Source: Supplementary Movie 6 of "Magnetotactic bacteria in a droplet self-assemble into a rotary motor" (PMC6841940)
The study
The authors enclose swimming magnetotactic bacteria (Magnetospirillum gryphiswaldense MSR-1, which carry internal chains of magnetic particles) in water droplets in hexadecane oil, apply a constant, uniform horizontal magnetic field, and study motion inside and outside the droplets. The population is roughly half north-seeking and half south-seeking.

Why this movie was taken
Companion movies film the same droplet (radius 55 µm) at its equatorial plane and above it; this one is focused on a parallel plane below the equator. Density is high, about 10^17 bacteria per cubic metre, so single bacteria cannot be made out. Single panel, ×40 phase contrast, grey levels, no fluorescence; the average image of the movie has been subtracted. The red arrow marked B gives the field direction; its strength is not stated for this movie. The study uses 1.1 µm melamine resin beads in the oil as flow tracers; the bright specks outside the droplet are probably these, but the caption does not say. 25 frames per second, printed clock 0 to 13.96 s. Scale bar 20 µm.

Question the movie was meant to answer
How, if at all, do the bacterial suspension and the surrounding oil move in this plane under the field, and how does this compare with other planes of the droplet?

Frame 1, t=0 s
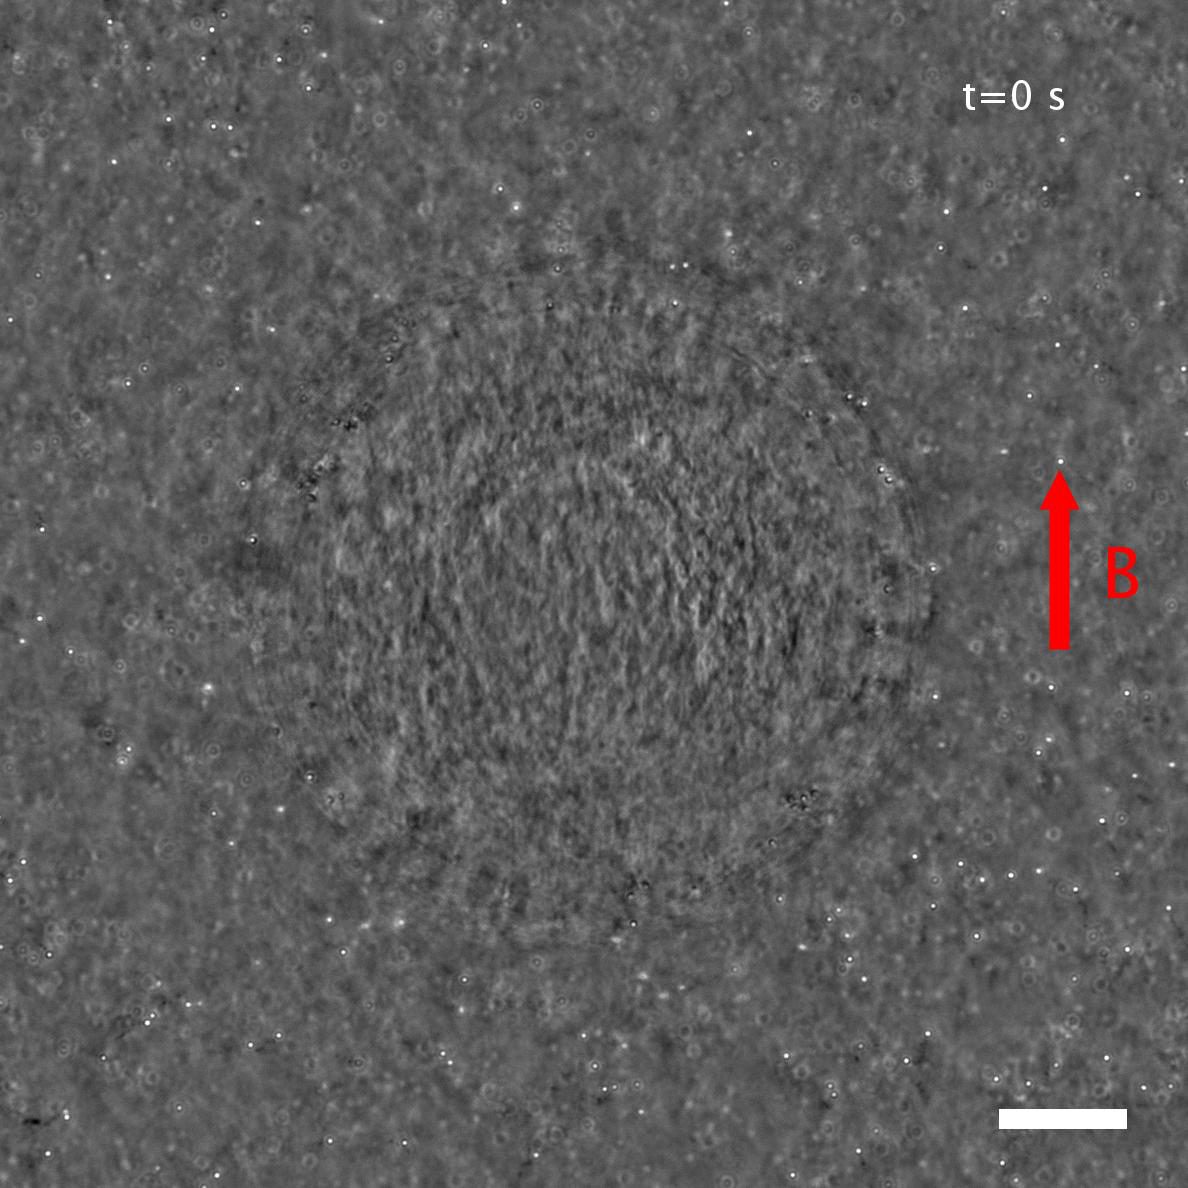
Each *Magnetospirillum* cell is a flagellated swimmer whose internal chain of magnetic particles acts as a compass needle. A uniform field can turn the cell but cannot pull it along, so its flagella must supply the propulsion. North-seekers should swim along B and south-seekers against it, driving the two groups toward opposite ends of the droplet. There the curved oil interface stops them while the field resists their turning. Cells pushing and being turned at that wall could stir the water, and a fluid interface could pass that motion to the oil. The experiment tests whether such individual efforts add up to organised flow, and whether the flow below the equator matches that in other planes.

At the clock's zero the suspension already looks aligned: the dense interior has a fine, streaky grain running mostly along B, tilted somewhat in places on one flank. The streaks probably reflect many overlapping cells and density fluctuations rather than single bacteria. Mean subtraction hides anything stationary, so grey level cannot show whether cells have piled up at the two poles. Probable tracer beads are scattered through the oil, and some particles cluster near the droplet edge. One frame cannot reveal swimming direction or flow; displacement of grain and beads will.

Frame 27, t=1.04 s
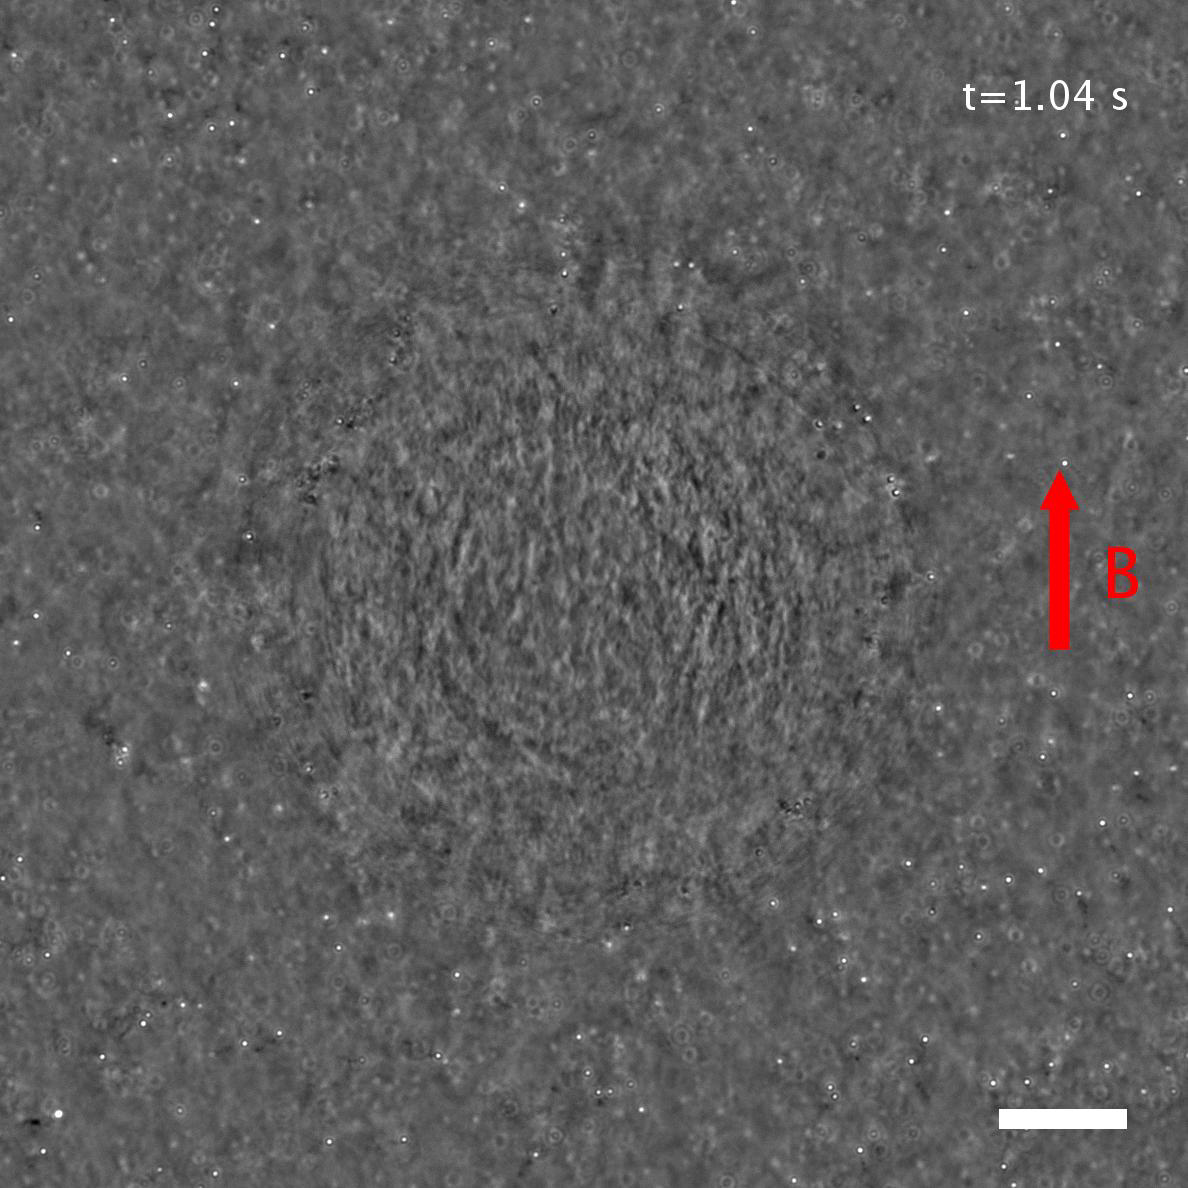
The bacterial suspension and the oil around it turn together as one organised vortex, clockwise in this view. Inside, single streaks change too fast to follow, but the grain's average drift is clockwise almost everywhere, very roughly 3 µm/s over the middle and faster toward the two poles; drift along the streaks, on the flanks, is harder to read. Outside, probable tracer beads on the flank nearest the arrow move against B at about 1.6 µm/s, while those on the opposite flank creep along B. Beads at the pole B points toward and at the other pole shift sideways in opposite directions. Distant beads show no common drift, which argues against stage drift or uniform oil flow.

This rotation is probably the summed effort of many cells. A cell pushed off B, by the curved wall or the flow, feels a magnetic torque that turns it back; it passes that torque to the water, and the mobile interface shears the oil. The core outruns the oil at the edge, so the droplet is not spinning as a rigid ball.

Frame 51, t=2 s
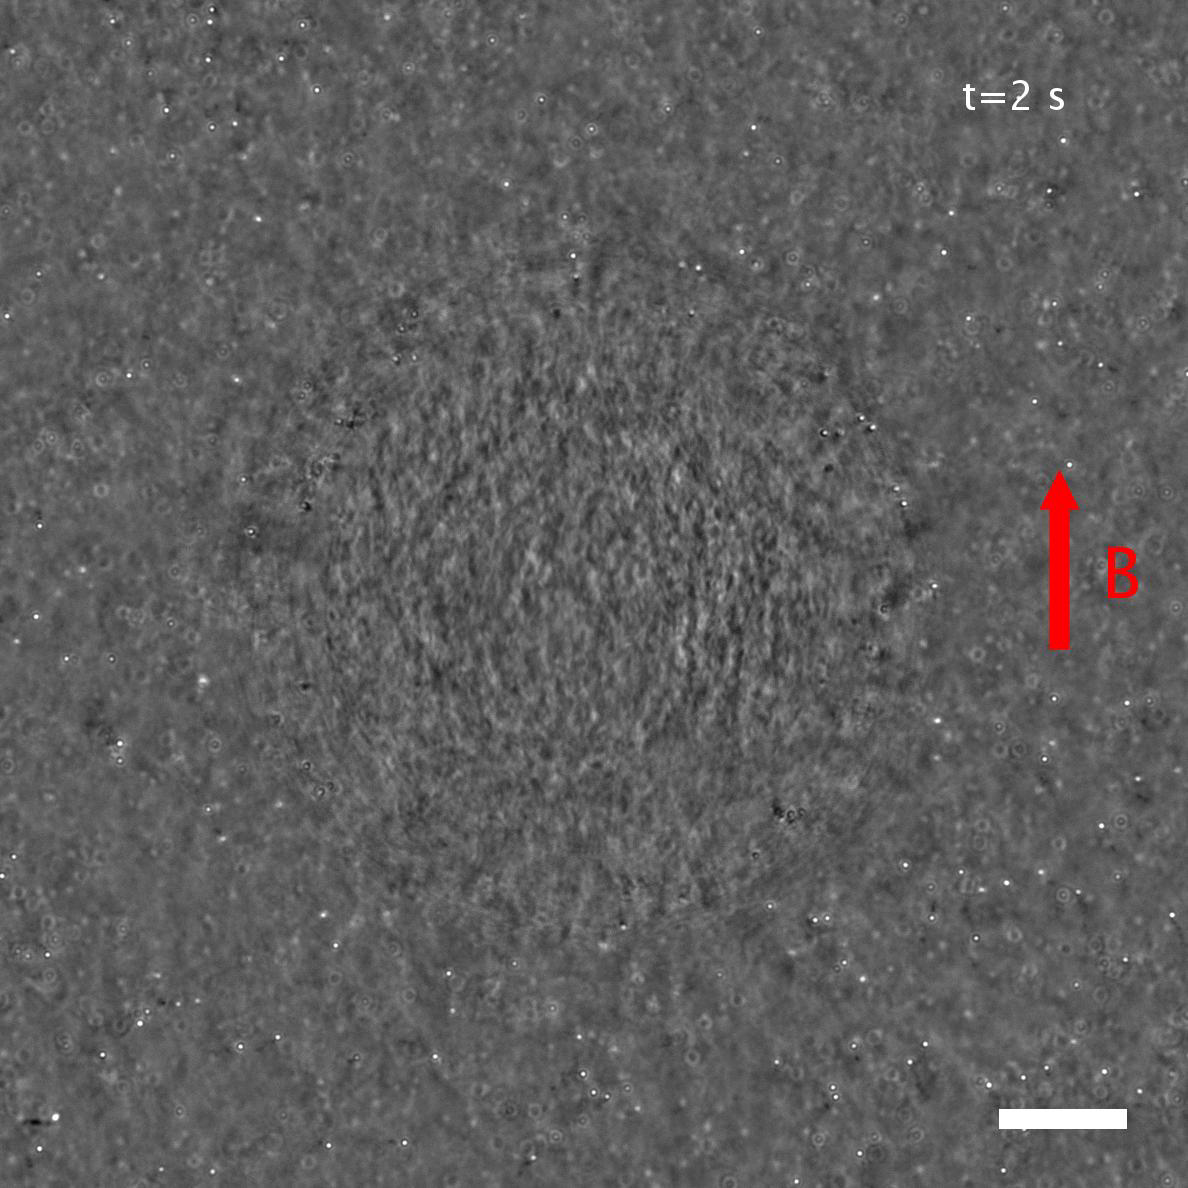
The cells are still driving the vortex. At this scale viscosity would stop the surrounding oil within milliseconds if forcing ceased, so its persistence points to continuous work. A constant field would merely align passive magnetic particles and let them settle. The energy therefore probably comes from the flagella: swimming keeps pushing cells out of alignment at the wall, and the field keeps supplying the opposing torque.

Probable tracer beads near the arrow-side flank again move against B, at about 1.5-2 µm/s, while those on the other flank creep along B at less than half that pace. Beads beyond the two poles drift sideways in opposite directions, and particle clusters near the droplet edge follow the same clockwise sense, so the oil flow is close to steady.

The suspension keeps its grain mostly along B while that grain drifts clockwise on average, at a speed unchanged from the first second. Water and oil therefore turn the same way, as expected if the interface passes the cells' torque outward. Curved bands that come and go within the grain could be transient cell groupings or optical effects of the curved droplet.

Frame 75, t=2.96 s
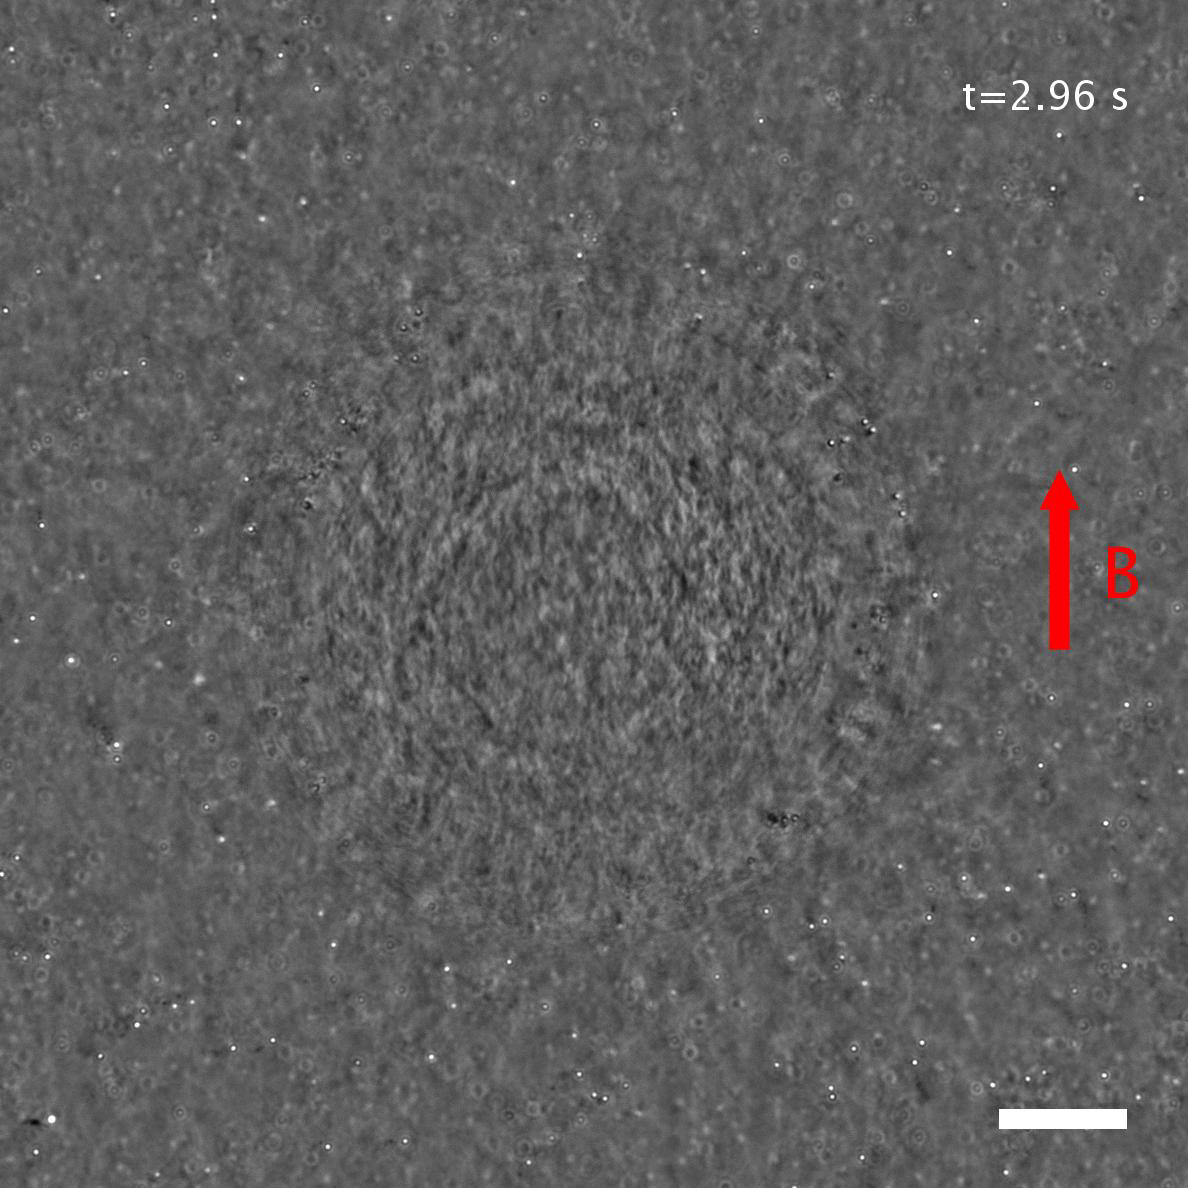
The bacteria keep the core of the vortex turning at the same strength, clockwise at very roughly 3 µm/s, while the oil around it moves more slowly than before. The grain stays mostly along B but is largely redrawn within about 0.16 s. Drifting passive cells would move only a fraction of a micrometre in that time, whereas *Magnetospirillum*, known to swim at tens of micrometres per second, would cross several. North- and south-seekers passing through each other would scramble the pattern further, so the rotation shows only in the average drift of the grain, not in any one streak.

Outside, probable beads on the arrow-side flank move against B at about 1 µm/s, and those at the poles shift sideways in the clockwise sense. Beads on the other flank move along B at about half that pace. Brownian jiggling, expected to be about half a micrometre per second of observation for such beads in hexadecane, could hide this in one bead but not in the average of a dozen. The flanks are therefore dragged unequally. Why the oil has slowed while the core has not is unclear; beads changing height or distance from the droplet could contribute.

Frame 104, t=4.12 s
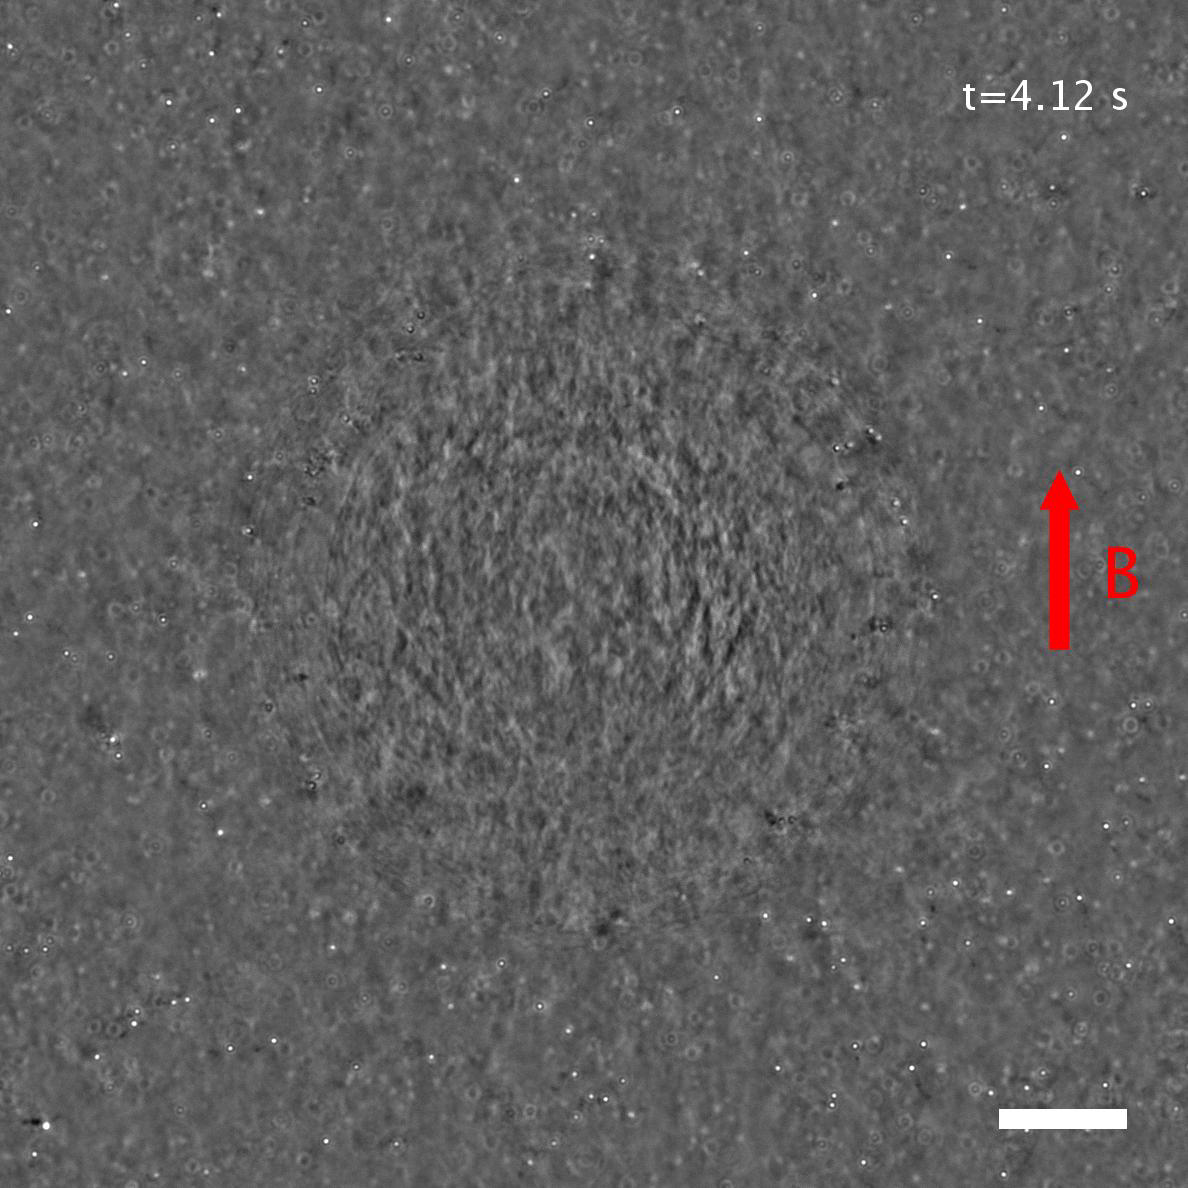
The two swimming groups keep the vortex turning without cancelling each other. A south-seeker swims backward relative to its magnetic moment, but the field still turns that moment toward B, so cells of either type tilted the same way pass the same sense of torque to the water. The sustained clockwise rotation of both the suspension and the oil fits such addition. The grain is mostly along B and leans different ways in different parts of the droplet; averaged over the whole interior its tilt is about a degree or less, too small to confirm the mechanism.

A probable bead near the pole B points toward shifts about 2 µm sideways, and particles by the arrow-side edge move against B at roughly 1-1.5 µm/s. Farther out, probable beads move more slowly, as expected for oil dragged by the droplet. On the opposite flank beads again creep along B, on average at less than half the arrow-side pace. Inside, the grain's average drift remains clockwise and is fastest toward the poles, where the streaks lie across the flow and their drift is easiest to read.

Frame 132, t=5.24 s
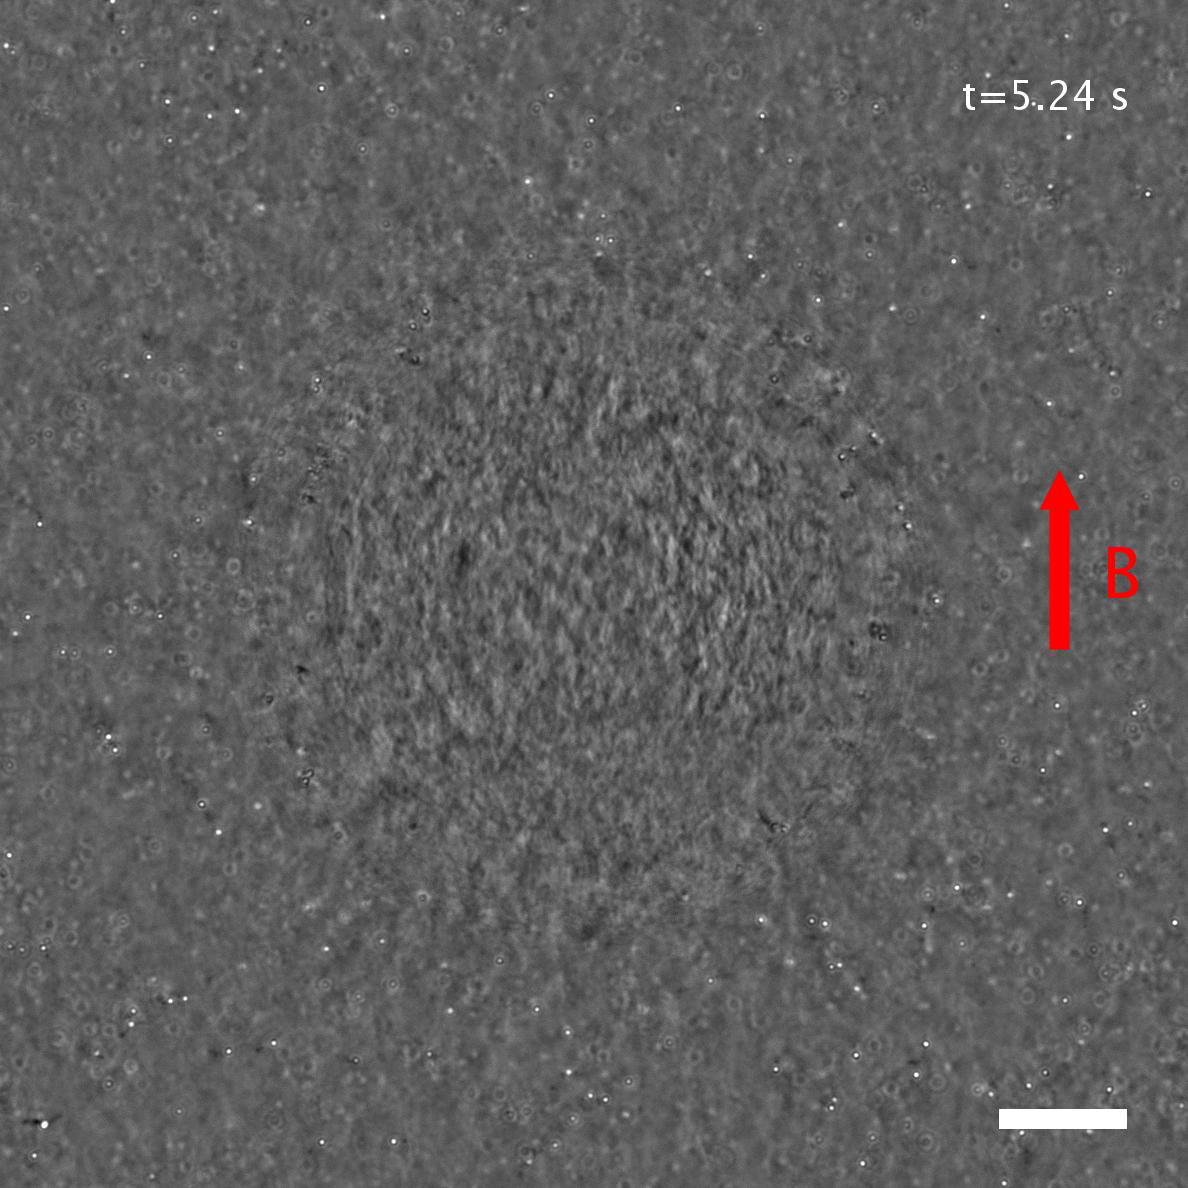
The bacteria keep driving the clockwise circulation, inside and out, though the oil is still dragged unequally around the two flanks. Particles by the arrow-side edge move against B by roughly 1 µm over this interval, while those by the opposite edge move along B by less than half as much on average. A probable bead beyond the pole B points toward shifts about 1.7 µm sideways. Because neighbours agree in direction, Brownian motion alone is unlikely.

The field probably matters for more than alignment. A freely swimming cell exerts no net torque on its surroundings, but a cell held against a field does. If such torques drive the clockwise flow, magnetic moments should on average lean counterclockwise of B. In other bacteria, suspensions confined in small wells form persistent vortices without a field (PMC11929451), so rotation by itself is not decisive. The grain is coarser on the arrow-side flank and shows no reliable net lean, but its average drift is clockwise throughout the interior.

